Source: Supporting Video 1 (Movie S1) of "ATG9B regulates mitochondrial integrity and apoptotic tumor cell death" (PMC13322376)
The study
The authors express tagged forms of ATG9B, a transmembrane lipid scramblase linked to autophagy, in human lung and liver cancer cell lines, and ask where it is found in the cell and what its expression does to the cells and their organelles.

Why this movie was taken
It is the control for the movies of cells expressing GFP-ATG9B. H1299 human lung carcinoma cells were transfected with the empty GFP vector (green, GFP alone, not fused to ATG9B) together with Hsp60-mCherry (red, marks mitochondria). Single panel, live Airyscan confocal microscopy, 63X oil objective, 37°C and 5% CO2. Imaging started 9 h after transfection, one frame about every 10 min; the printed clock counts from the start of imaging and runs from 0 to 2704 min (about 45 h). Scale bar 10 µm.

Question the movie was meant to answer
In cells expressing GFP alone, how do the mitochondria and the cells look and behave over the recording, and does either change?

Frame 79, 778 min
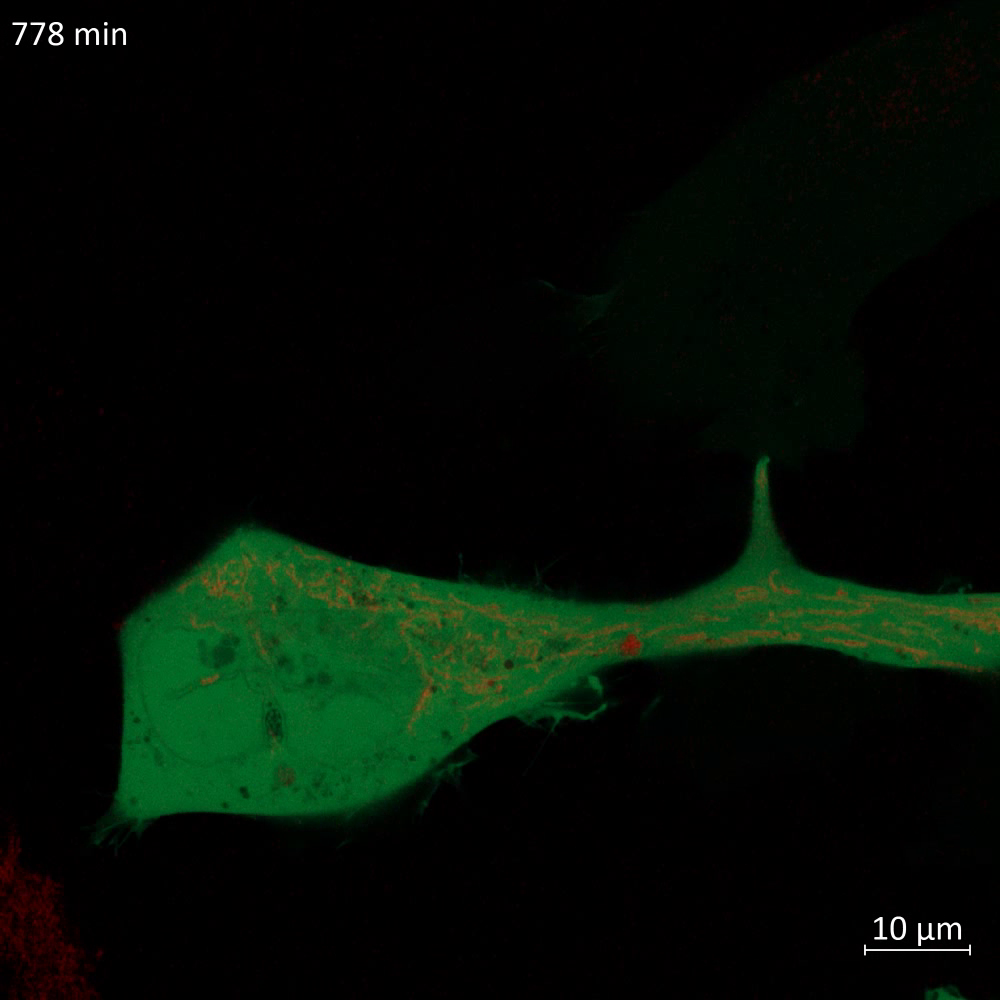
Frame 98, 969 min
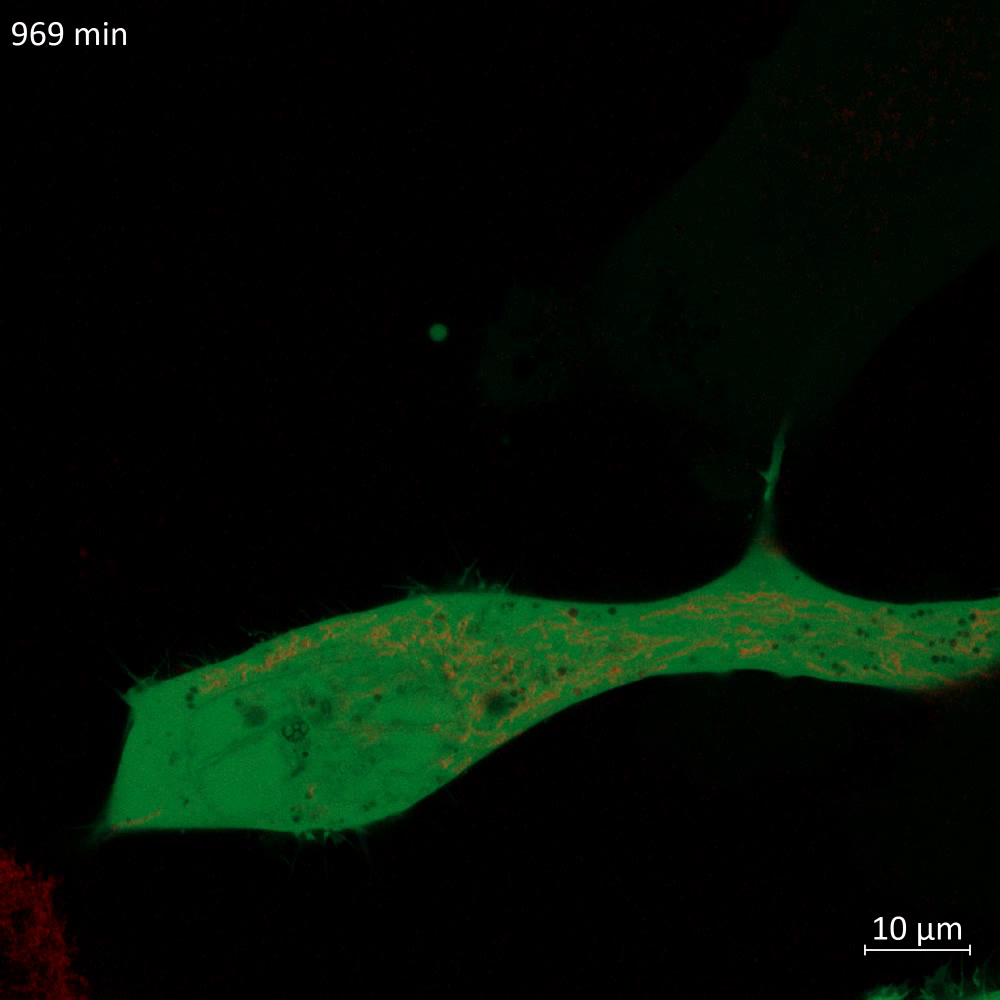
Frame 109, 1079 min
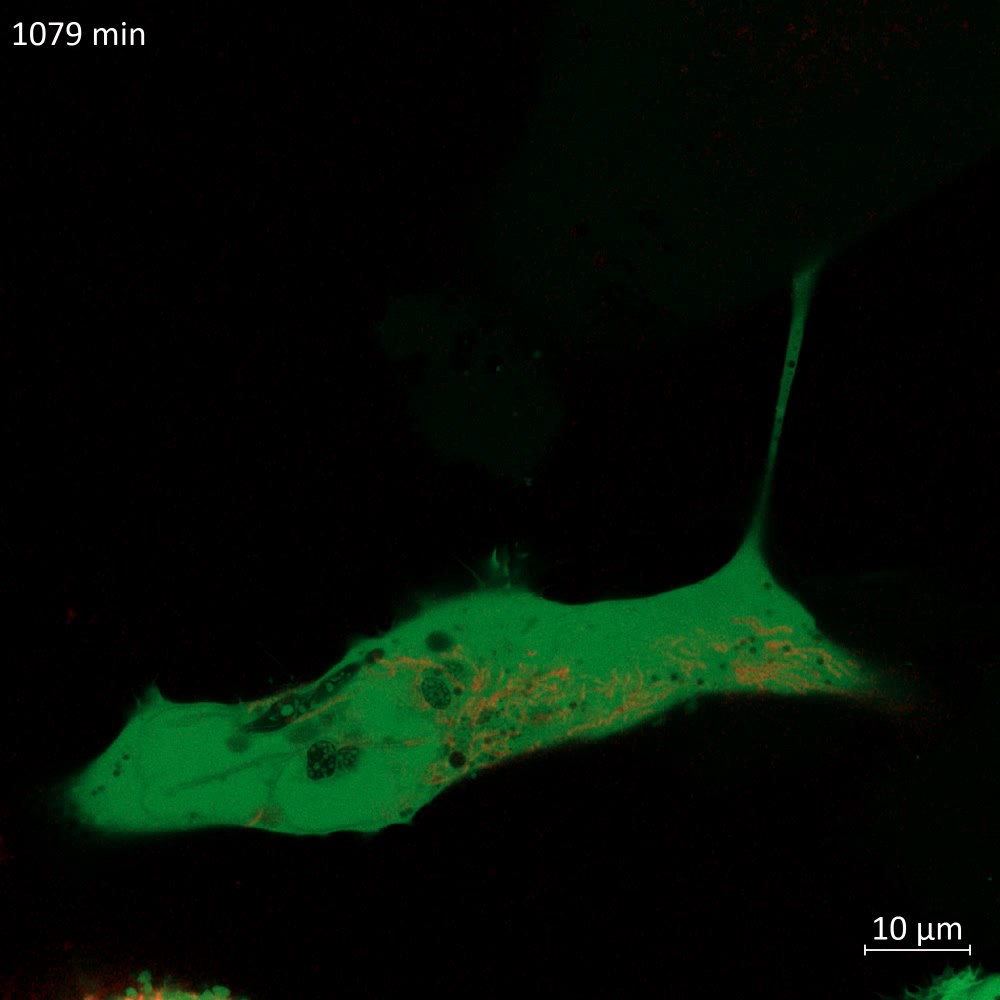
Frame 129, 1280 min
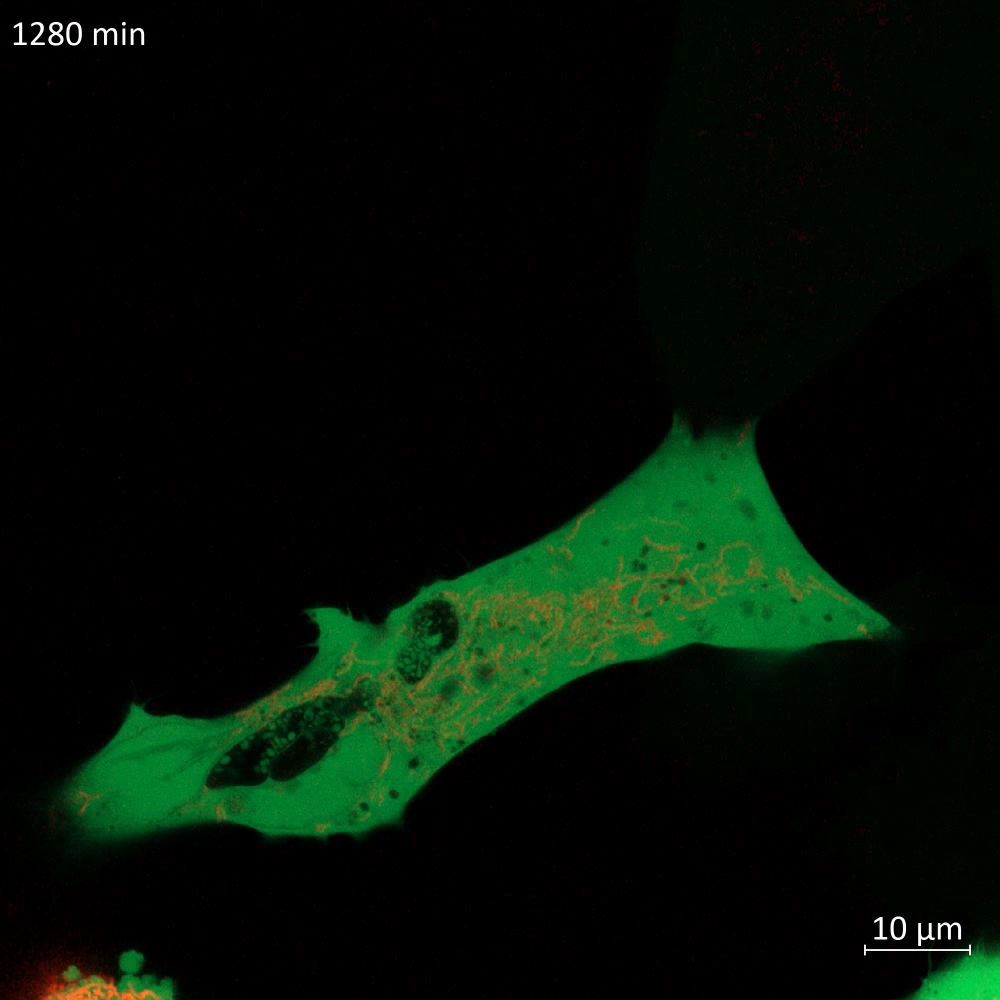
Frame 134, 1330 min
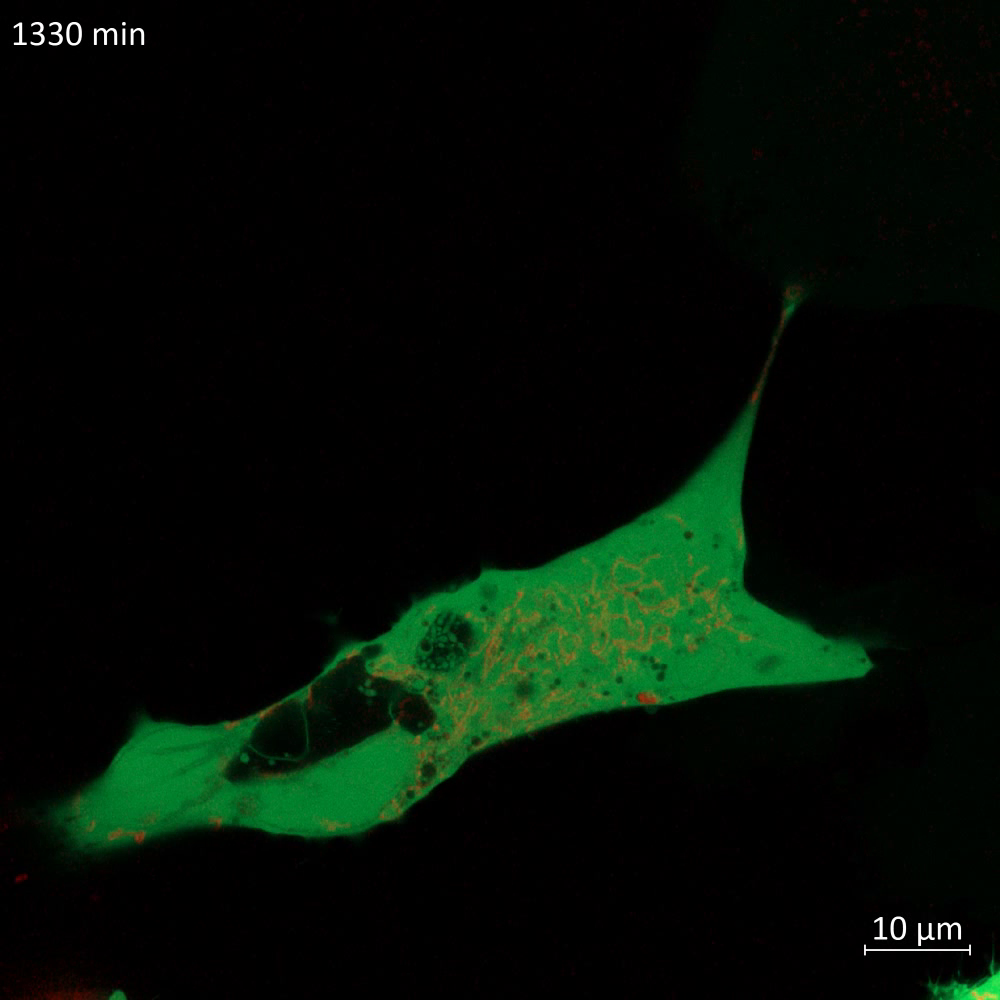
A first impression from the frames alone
Giant vacuoles packed with GFP-bright globules in the GFP-only control. Frames: a honeycombed compartment lies at the nuclear fold at 838 and 969-989 min. From 1069 to 1300 min, GFP-excluding vacuoles contain many roughly micrometre-sized globules that still carry GFP. By 1330 min the long vacuole is mostly clear, while the second is still packed. Knowledge: free GFP is cytosolic and common GFP variants dim in acid. Inference: the globules are either cytoplasm budded into the lumen (giant multivesicular or microautophagy-like) or still-connected cytoplasmic fingers, and bright GFP suggests the globules are not strongly acidified. Their later loss could be digestion, acidification or collapse. This bears directly on a study of an autophagy scramblase, because the baseline itself produces such structures.

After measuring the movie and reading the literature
Vacuoles filled with cytoplasm-like droplets in one cell
In one cancer cell making only GFP, large fluid-filled vacuoles appeared crowded with small GFP-bright droplets, and over several hours the vacuoles grew and most of the droplets disappeared from view.

What cannot be settled comes first: this is one cell in one GFP-only movie, a single optical plane every 10 minutes, with no membrane, lysosome or ER marker. Whether the globules are closed, which compartment holds them and why it swells are untested.

Soluble GFP paints the cytosol, so membrane compartments appear as holes. By eye, a speckled body about 2 µm across lies in the nuclear fold at frame 78, somewhat before the first reader's frame 85. It leaves the plane and returns at frame 96; by frames 101-109 several bodies are stuffed with GFP-bright globules. Later a chain of vacuoles, partitioned by thin GFP-bright septa, lies over the nucleus, and a rounder vacuole nearer the arm is packed like a bag of beads. Segmented area grows from 27 µm² at frame 102 to 140 at frame 135, while bright interior falls from about 0.5 to 0.10. At frame 134 the chain is nearly clear and the second vacuole still packed, which clears by about frames 143-150. The loss is uneven: 0.10 already at frame 120, up again at 123, and globules present at 138-143. Movement through the plane may explain part of this.

The globules are mostly below a micrometre (225 frame-by-frame profiles, median 0.57 µm), dimmer when small, and close to host cytosol brightness when large; a few peaks read 1.06-1.14. That fits blurred cytosol. It also fits connected fingers cut across, and about half the profiles are elongated. Tight packing of small round profiles with few long ones leads me to favour separate droplets in this cell, at about 0.6. Engulfed debris is less likely but not excluded, because one neighbour matches the host's brightness. Mitochondria run round the vacuoles and none is evident inside globules. Brightness argues against strong acidity within globules, not within the vacuole.

The two ATG9B movies show no such structure (0 of 2), but their GFP is membrane-bound. The first reader's claim that 'the baseline itself' makes these structures rests on 1 of 1 cell and must be narrowed to it.

Passages, Figures 1-5 and supplement text do not describe it; Figure 6 and some supplementary images were not opened. The nearest opened paper shows intraluminal vesicles in drug-enlarged lysosomes; fusion-derived fragments are known in yeast. What remains is an undrugged time course in one cell: a new case of a known kind.

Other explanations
1. Cytoplasmic fingers or folds connected out of plane, including swollen ER or nuclear-envelope space with cytoplasmic islands (about 0.3 together). For: single plane, flattened vacuoles, real septa, 48% of profiles with aspect ratio 1.5 or more, start in a nuclear fold; brightness fits equally. Against: many small round profiles packed in one body (f125, f128), only 5% with aspect ratio above 3, later bodies away from the fold; mitochondria stay thread-like. Not excluded.

2. Engulfed external GFP debris (about 0.1). For: a blebbing GFP neighbour at bottom left from about f108; its region's median 95-119 matches the host's, so brightness does not exclude it; red clumps sit on the cell's edge in the early frames supplied, and uptake was not tested. Against: the first speckled body (f78) precedes that neighbour's appearance in the field, though cells outside the field are unseen; globule peaks mostly stop at host cytosol level; the bottom-right neighbour is brighter (157-231).

3. Noise, display or sharpening artefact (below 0.02). Changes of focus and cell shape do affect apparent area, appearance and loss; part of the growth and clearing may be movement through the plane.

4. Trigger (lipofection, light over 45 h, GFP level, stress): unknown; a question beside the above, not a competing structure.

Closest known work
NEAREST: PMC11151102 (opened). Stress-induced lysosomal microautophagy; live SIM shows fast-moving intraluminal vesicles inside enlarged lysosomes. Same: many vesicles inside swollen compartments seen live. Differs: monensin or nigericin then apilimod, membrane and LC3 labels, proven lysosomal.

PMC6299085 (opened): yeast vacuole fusion internalises the boundary membrane as an intralumenal fragment. Same: abutting vacuoles with a boundary between. Differs: yeast, membrane cargo; relevance to humans is speculation there.

PMC4160200 (opened): RhoB tail sends fluorescent protein to intraluminal vesicles in HeLa, dilated by chloroquine. Differs: lipid-anchored cargo; plain GFP was diffuse.

LEFT AS NEW: only the hours-long record, in one undrugged transfected cell, of vacuoles with free-GFP-bright globules growing and losing them. No new mechanism is shown.

Abstracts only, not opened: PMC12934144, PMC5342458, PMC9267113, PMC12085569, PMC11498936.

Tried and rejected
Local-maximum count per vacuole area: near 1/µm² everywhere, counts noise and septa, rejected. Segmented area as an onset marker: 0-5.5 µm² already at f60-75, rejected. Neighbour brightness to exclude engulfed debris: bottom-left neighbour too similar, uninformative. Mitochondria inside globules: none evident, by eye. Same structures in the ATG9B movies: not seen, only plain small dark vesicles. Globule tracking: not attempted, 10-min spacing too long. Nine literature searches; those on Rab5-Q79L and lipofection vacuoles gave no direct match, which does not show that none exists.

